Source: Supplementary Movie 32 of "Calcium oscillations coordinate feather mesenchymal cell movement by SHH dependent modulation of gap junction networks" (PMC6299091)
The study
The authors culture dorsal skin from chicken embryos and image calcium and cell movement in developing feather buds, testing how ion channels, gap junctions and Sonic hedgehog (SHH) signalling affect them.

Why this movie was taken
It appears to be one of three movies of stage H&H 34 feather buds treated with 5 µM cyclopamine, which blocks SHH signalling. The treatment is inferred from the text and file order; the caption gives only the movie number. Cells carry a virus encoding the calcium sensor GCaMP6s (green, brighter when calcium rises) and mCherry (red, reference for expression level). Left: 3D rendering in a box. Right: pseudocolour image of the GCaMP6s/mCherry ratio, probably a virtual section; blue is low, red is high. Exact colour scale and bud orientation are not given. The printed clock runs from 00:00:00 to 08:36:30, read as hours:minutes:seconds. Each time point is a confocal z-stack, several minutes apart. Scale bar 50 µm.

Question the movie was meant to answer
With SHH signalling blocked, where and when does calcium change in the bud over several hours, and how do the changes in different cells relate to each other?

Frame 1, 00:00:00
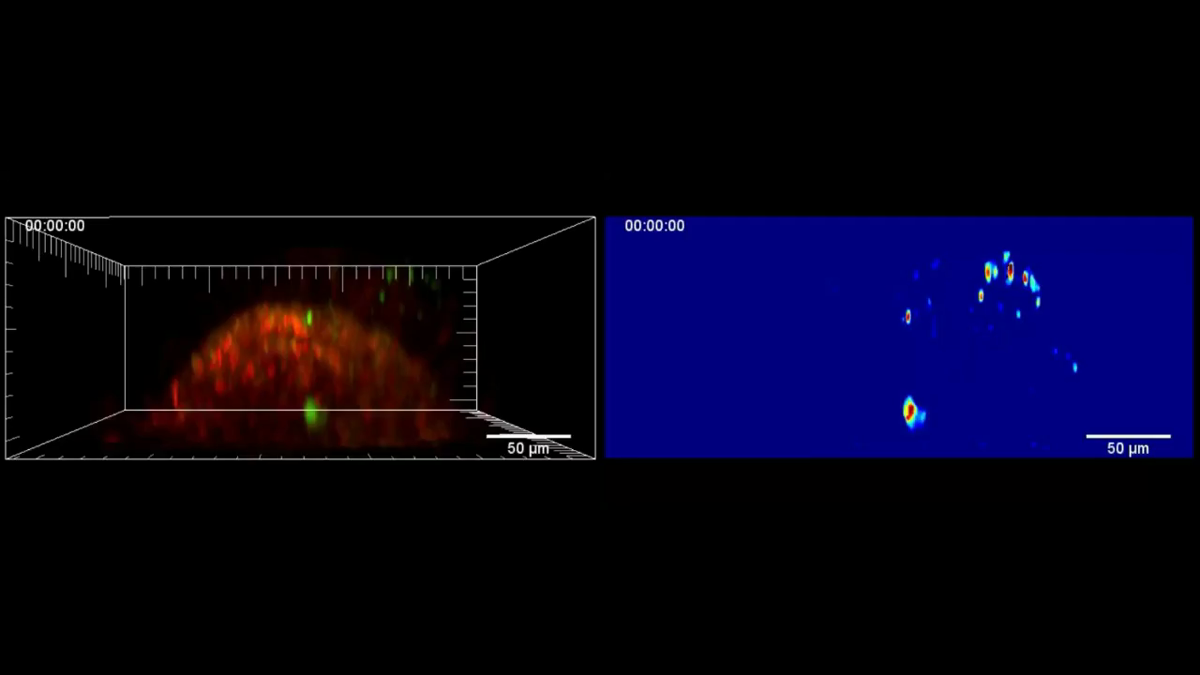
A feather bud is a dome of mesenchyme covered by epithelium, and it elongates as its mesenchymal cells move together. In feather buds, the epithelium is known to secrete SHH, which acts on nearby mesenchyme through Smoothened. Calcium can enter cells through membrane channels, and gap junctions can pass ions and small messengers between neighbours, so activity in one cell could recruit others. Cyclopamine, the inferred treatment, inhibits Smoothened. The experiment therefore asks whether bud cells still raise calcium, and whether they do so together, without this signal.

At the start, most of the bud is at low calcium. mCherry shows many expressing cells across the dome, yet their GCaMP6s/mCherry ratio stays near the floor of the map. The clear exceptions are one small cell near the apex and a larger cell or cluster at the base, with quiet tissue between them, so high calcium is isolated rather than tissue-wide. The group of high-ratio spots off one flank sits in a faint, sparsely labelled shell outside the dense dome. In the study's companion tracking movies a similar shell is cut away to leave "mesenchyme only", so these are probably epithelial cells over a mesenchymal dome, with ratios perhaps inflated by weak mCherry. One time point cannot separate brief transients from sustained calcium, as in a dying cell, or show whether cells are coordinated.

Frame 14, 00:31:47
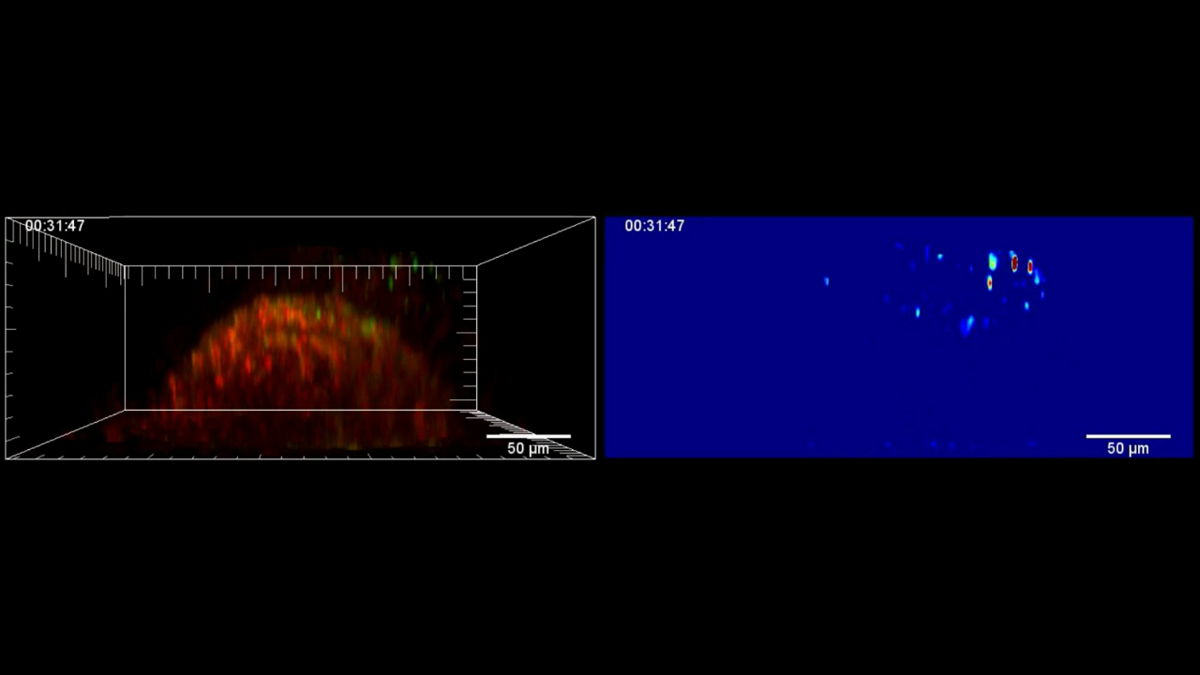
Individual bud cells raise and lower calcium on different schedules, with no sign that they recruit their neighbours. The large basal cell or cluster is back to low ratio by 00:07:56, so its calcium rise was brief rather than a lasting overload. Another site deeper at the base flares only at 00:15:53 and is quiet at the next time point. The cell near the apex instead stays high for about 16 minutes, then declines while mCherry persists around it, which suggests falling calcium. It may have held calcium up through prolonged entry or store release, or fired repeatedly between samples.

By 00:31:47 a weaker patch appears on the shoulder of the dome, possibly the start of activity in a few adjacent cells. Most of the bud remains near baseline, so calcium signalling persists under the inferred SHH block but looks sporadic. Stacks eight minutes apart could miss fast spread through gap junctions. The off-flank spots largely persist, unlike the brief basal flares.

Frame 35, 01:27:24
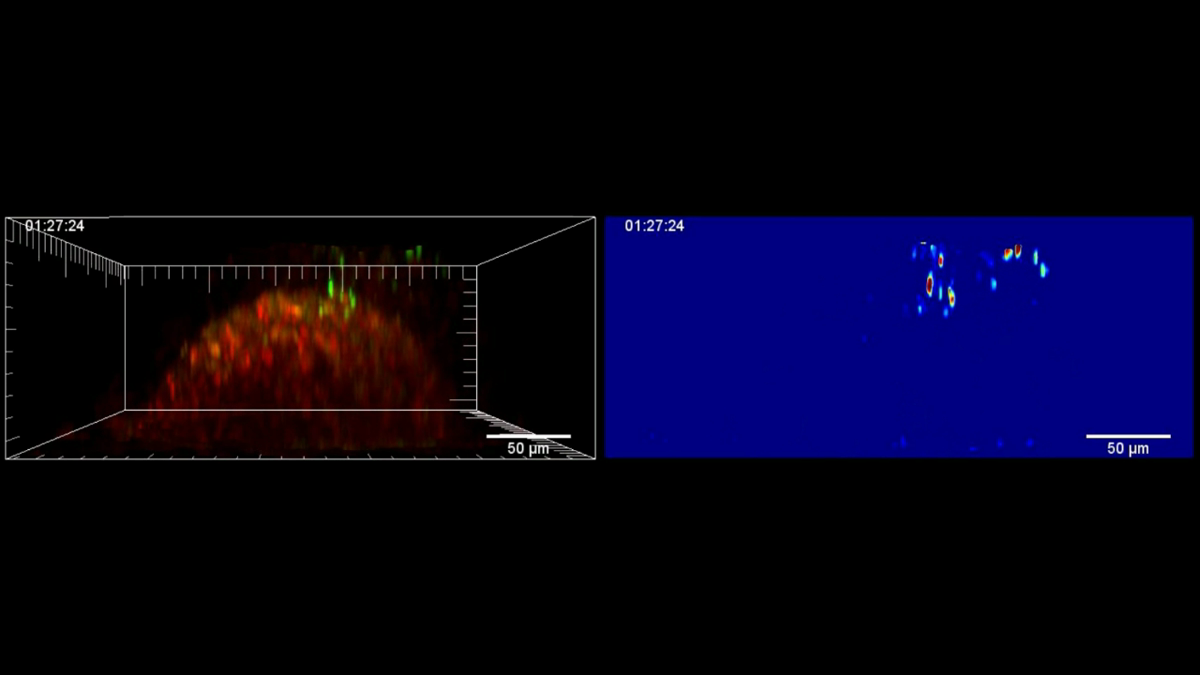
The bud now shows its first clear local group of high-calcium cells, after about 40 minutes of scattered activity. Within one sampling interval, between 01:11:30 and 01:19:27, several neighbouring cells at and just above the apex brighten in GCaMP6s itself as well as in ratio, so weak mCherry alone cannot explain the rise; they are still high at 01:27:24. One nearby cell was already modestly raised throughout, and another at the surface glowed weakly from about 01:03, but no order of spread is resolved. Gap-junction coupling could link these cells, as could a shared stimulus such as ATP or local stress. The uppermost cells project beyond the densely labelled dome while the lower ones sit in its rim, so the group probably straddles the boundary between epithelium and outermost mesenchyme. Deeper mesenchyme stays mostly quiet.

The shoulder patch at 00:31:47 faded by the next stack without spreading. At 00:39:43 a flat band well above the dome also lit briefly, probably in the overlying epithelial shell, though it sits at the edge of the volume. The inferred SHH block therefore still permits local, near-simultaneous activity, but not yet bud-wide coordination.

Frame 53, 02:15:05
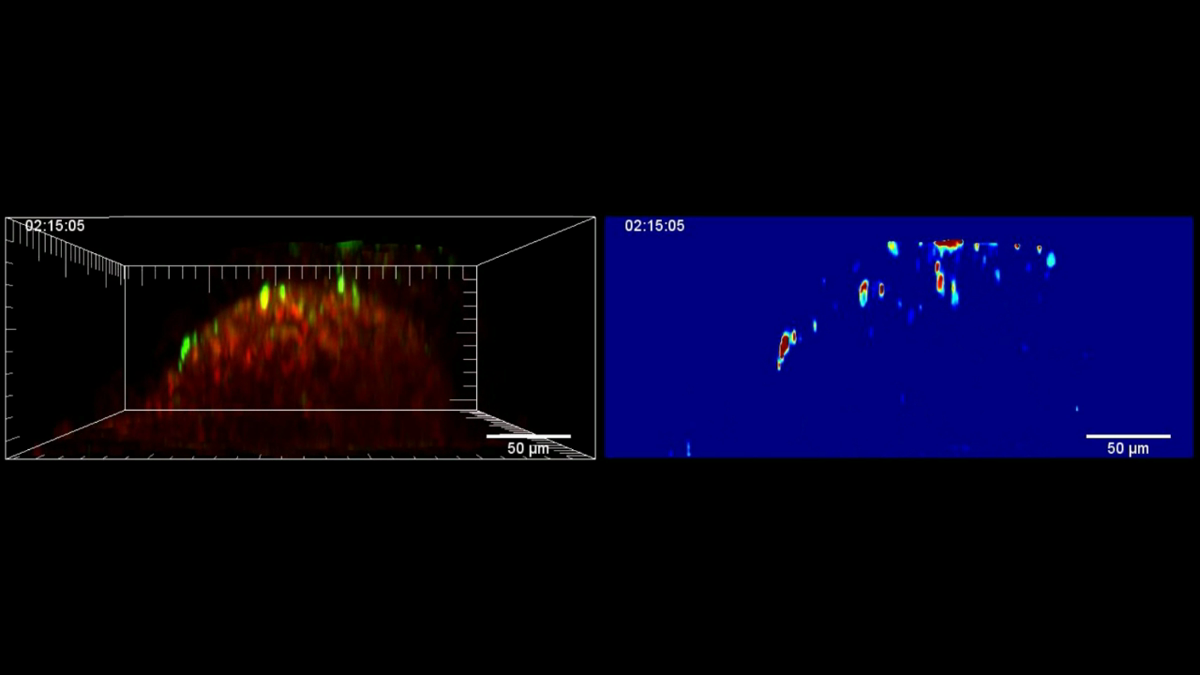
Calcium activity now spreads to more sites along the rim of the dome, and several cells hold calcium high for tens of minutes. An mCherry-expressing cell across the apex from the earlier group begins to brighten in GCaMP6s at 01:35:21, is clearly high by 01:43:18 and stays so. At 01:51:14 a faint row of raised ratios follows the rim down the flank; by 01:59:11 a small cluster at its lower end is strongly high, as is a neighbour of the apical cell, and both persist. In a companion cross-section that shows the same events at the same clock times, the flank cluster lies at the very edge of the dense dome, so it is probably outermost mesenchyme or basal epithelium.

The row could be a weak signal passing between coupled cells, or a shared stimulus they answer unequally. Most of the row fades, so any coupling recruits few cells fully; in short H&H 34 buds, injected dye also passes less readily toward the bud centre (PMC11161087). Sustained elevation suggests prolonged entry or unresolved repeated firing, though stress or early death is possible. The basal flare at 01:59:11 is gone by the next stack, and deep mesenchyme stays mostly quiet. The flat layer above the dome lights again at 02:15:05, so it is intermittently active.

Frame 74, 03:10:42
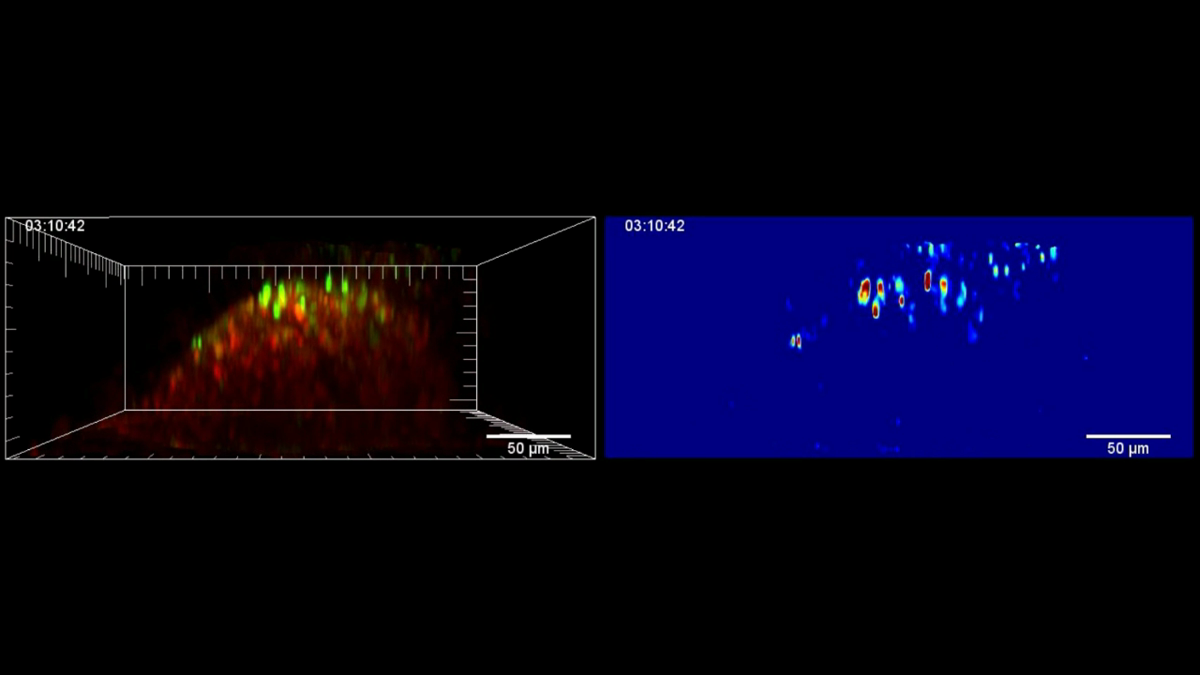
Calcium activity becomes concentrated at the bud apex, where more cells join the few that were already high. Until about 02:46 the long-active apical cells stay raised while cells between them show only modest, shifting ratios. By 02:54:49 one of these, weakly raised at 02:46:52, has become strongly high beside a long-active cell; by 03:02:45 others flare just below the cells across the apex, and the area of strongly raised signal nearly doubles in that one interval. GCaMP6s brightens with the ratio, and most remain raised at 03:10:42.

This is the strongest local clustering so far. It fits recruitment through gap junctions or released ATP, but a shared stimulus remains possible: the new cells appear within one or two stacks, with no resolved front. Those below the surface lie within the dense dome, so they are probably outer mesenchyme.

The strong flank site shrinks steadily to a small pair of spots by 02:46:52, and its GCaMP6s falls, although the pair still reads high at 03:10:42. Its elevation was at least partly reversible, making terminal calcium overload less likely there. A patch at the base flares at 02:46:52 and is gone by the next stack; most deep mesenchyme stays quiet.

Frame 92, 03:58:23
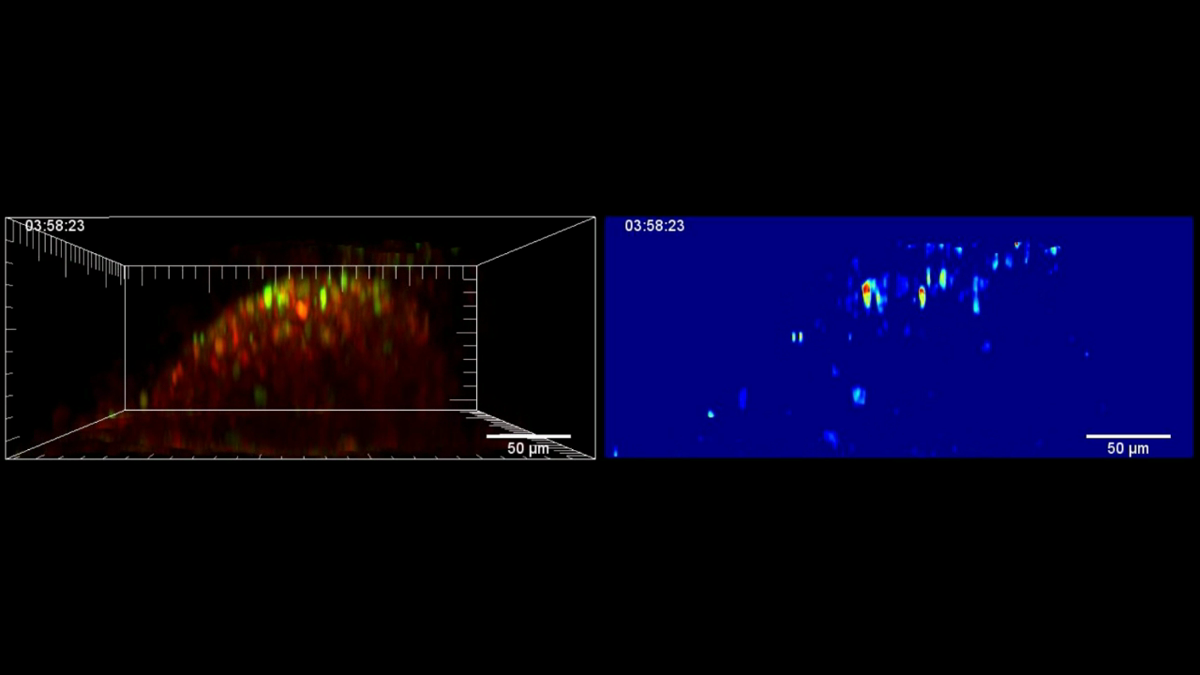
The apical cluster is winding down cell by cell, so the strong grouping around 03:10 was temporary. The neighbour beside the long-active apical cell drops by 03:18:39, within one interval, while the one just below it stays high until 03:42:29 and then weakens, and cells across the apex decline more gradually. The long-active cell remains raised throughout. Such staggered decay suggests each cell sets its own balance of calcium entry, release and clearance, even if a shared signal helped start the rise. A strongly mCherry-expressing cell nearby keeps a low ratio, so expression alone does not produce these signals.

Recruitment continues but sparsely: a subapical cell flares at 03:18:39 and fades over about half an hour, and another, rising from 03:50:26, is strongly high at 03:58:23.

Deep tissue is not silent. Two basal patches light at 03:18:39 and vanish by the next stack; a different one appears faintly at 03:50:26 and strengthens by 03:58:23, when other weak sites show near the base. These are possibly mesenchymal cells, without visible spread between them.

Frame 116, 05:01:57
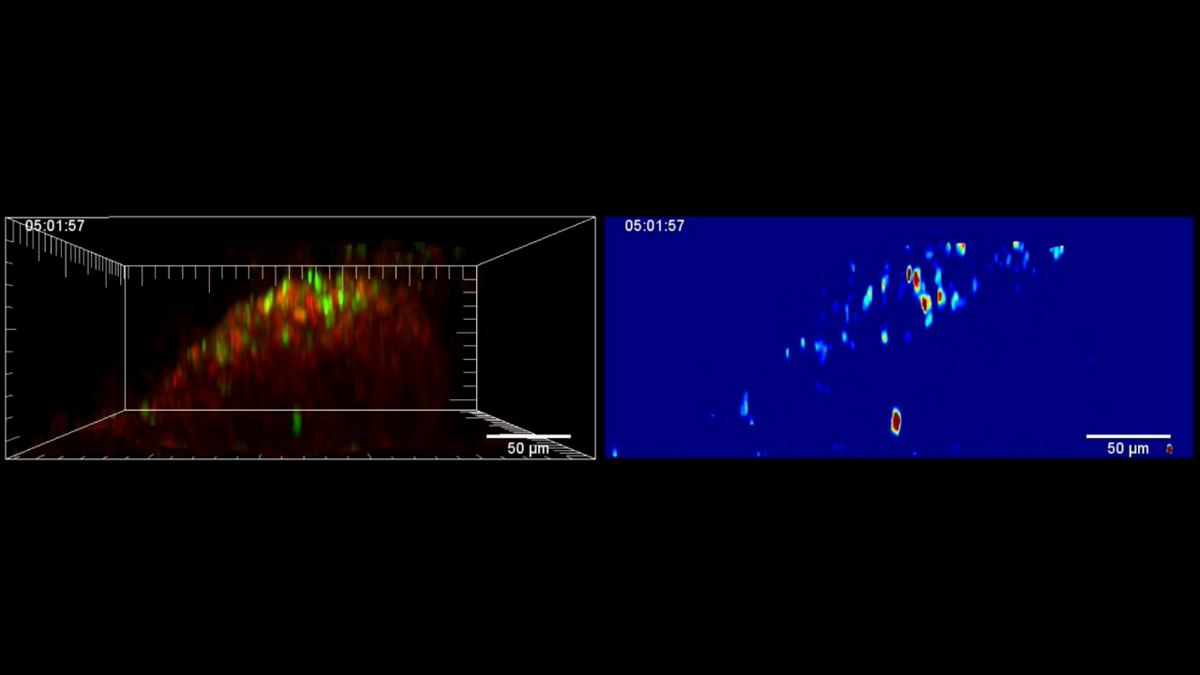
Calcium activity regroups strongly at the apex and then steps down the flank, while the long-active apical cell finally drops to a modest level. Between 04:06:20 and 04:22:13 apical activity nearly matches the peak around 03:10: a neighbour on the long-active cell's flank side becomes strongly high, and other cells flare below it and across the apex. At 04:22:13 a second flank cell, about 25 µm further down, is high at the same time as the first; by 04:30:10 the first is quiet and the second persists. Two simultaneous cells rule out one migrating cell, so a relay down the flank is plausible, though independent firing remains possible. Most of the apical signal collapses in that same interval, which suggests a shared change in drive.

From 04:14 several subapical cells hold raised ratios. A new cluster, bright in GCaMP6s too, builds from 04:46 to 04:54 around the persistently active cell across the apex and is still present at 05:01:57. A third flank cell, near the second, fires strongly at 04:54:00 and is quiet at the next stack.

A deep basal site, faint at 04:46:03, is strongly high at 05:01:57 with no visible partner. Deep cells, possibly mesenchymal, can therefore mount strong calcium rises under the inferred SHH block.

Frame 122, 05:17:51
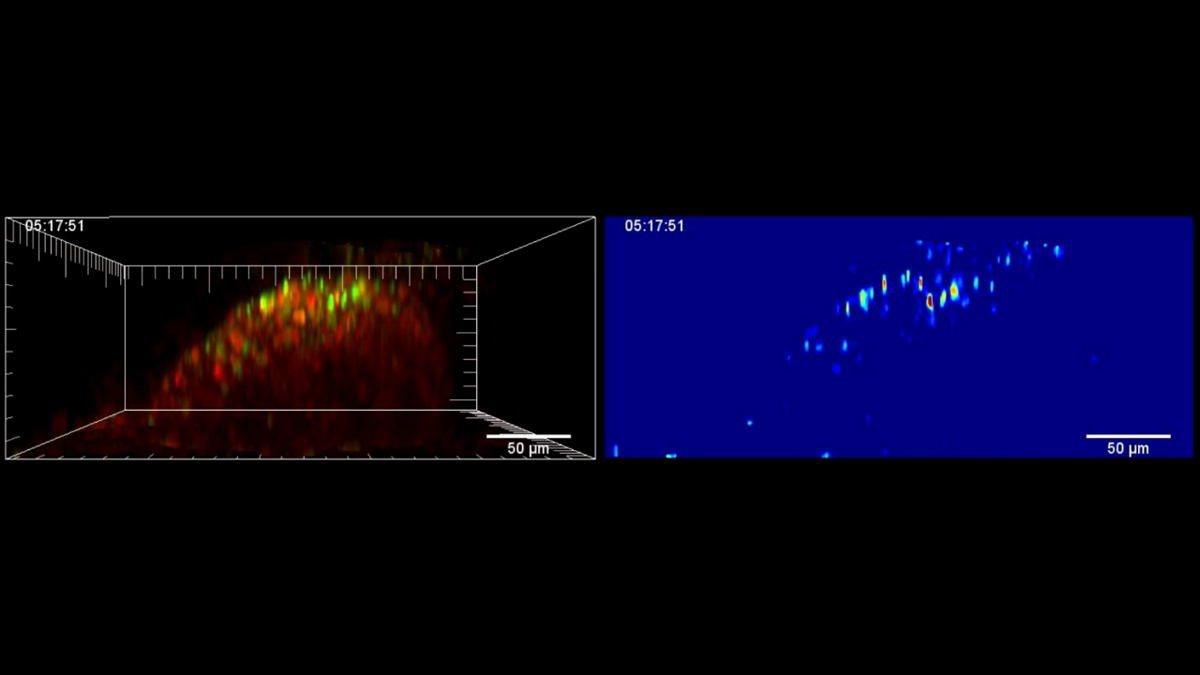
Calcium activity at the apex redistributes: the strong cluster weakens as moderate activity extends through cells on both sides. The two uppermost cells shrink to about half their high-ratio area by 05:09:54. The larger cell just below them stays strongly high until then and is reduced but still raised at 05:17:51. Meanwhile, a flank-side cell becomes strongly high at 05:09:54, and by 05:17:51 its neighbours and cells across the apex also rise, brightening in GCaMP6s. This fits cells recovering while others are recruited through gap junctions or released ATP, but no ordered front links them, so independent or shared triggering remains possible. A deeper subapical cell stays raised through 05:09:54, then switches off.

The deep basal site remains high at 05:09:54 and is quiet at 05:17:51, so its strong rise was transient. A weak site about 15 µm away accompanies it only at 05:09:54; limited local coupling or coincidence could explain the pair. Neither recruits wider deep tissue.

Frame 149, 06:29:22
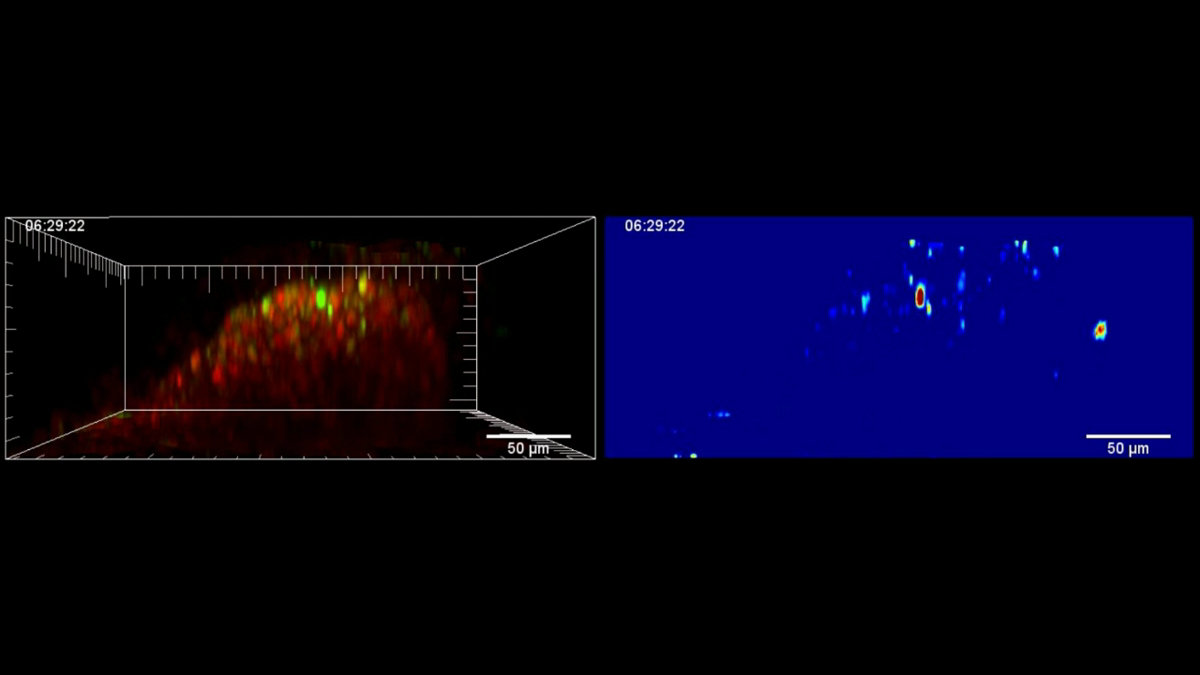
Calcium activity contracts from a broad group of apical cells to one dominant cell, while a neighbouring mesenchymal cell goes through what may be a terminal calcium surge. Moderate activity still extends along the rim at 05:25:47, then most of those cells decline. A cell next to the previously strongest one is already raised then, becomes strongly high by 05:41:41 and remains raised through 06:29:22, weakening slightly at 05:57:34 and 06:05:31. GCaMP6s is bright there too, so this is probably prolonged calcium entry or unresolved repeated firing. Its formerly stronger neighbour stays moderately raised, consistent with local coupling but not proof of transfer.

About 20 µm toward the flank, the strongly mCherry-expressing subapical cell that had kept a low ratio for hours begins to rise at 05:49:38, becomes very bright in GCaMP6s at 05:57:34 and 06:05:31, and appears as a larger and a smaller spot at 06:13:28 while its mCherry falls. By 06:21:25 both reporters have gone from that place. This suggests calcium overload with cell breakup; division or movement out of view is less likely but not excluded.

Deep tissue is mostly weak, but a site at the foot of the sloping flank flares strongly at 05:33:44 and again at 05:57:34, nearly quiet between: repeated firing 24 minutes apart, though it lies at the edge of the volume. The strong far-side spot lies outside the dome with faint GCaMP6s and almost no mCherry, so its ratio may be inflated.

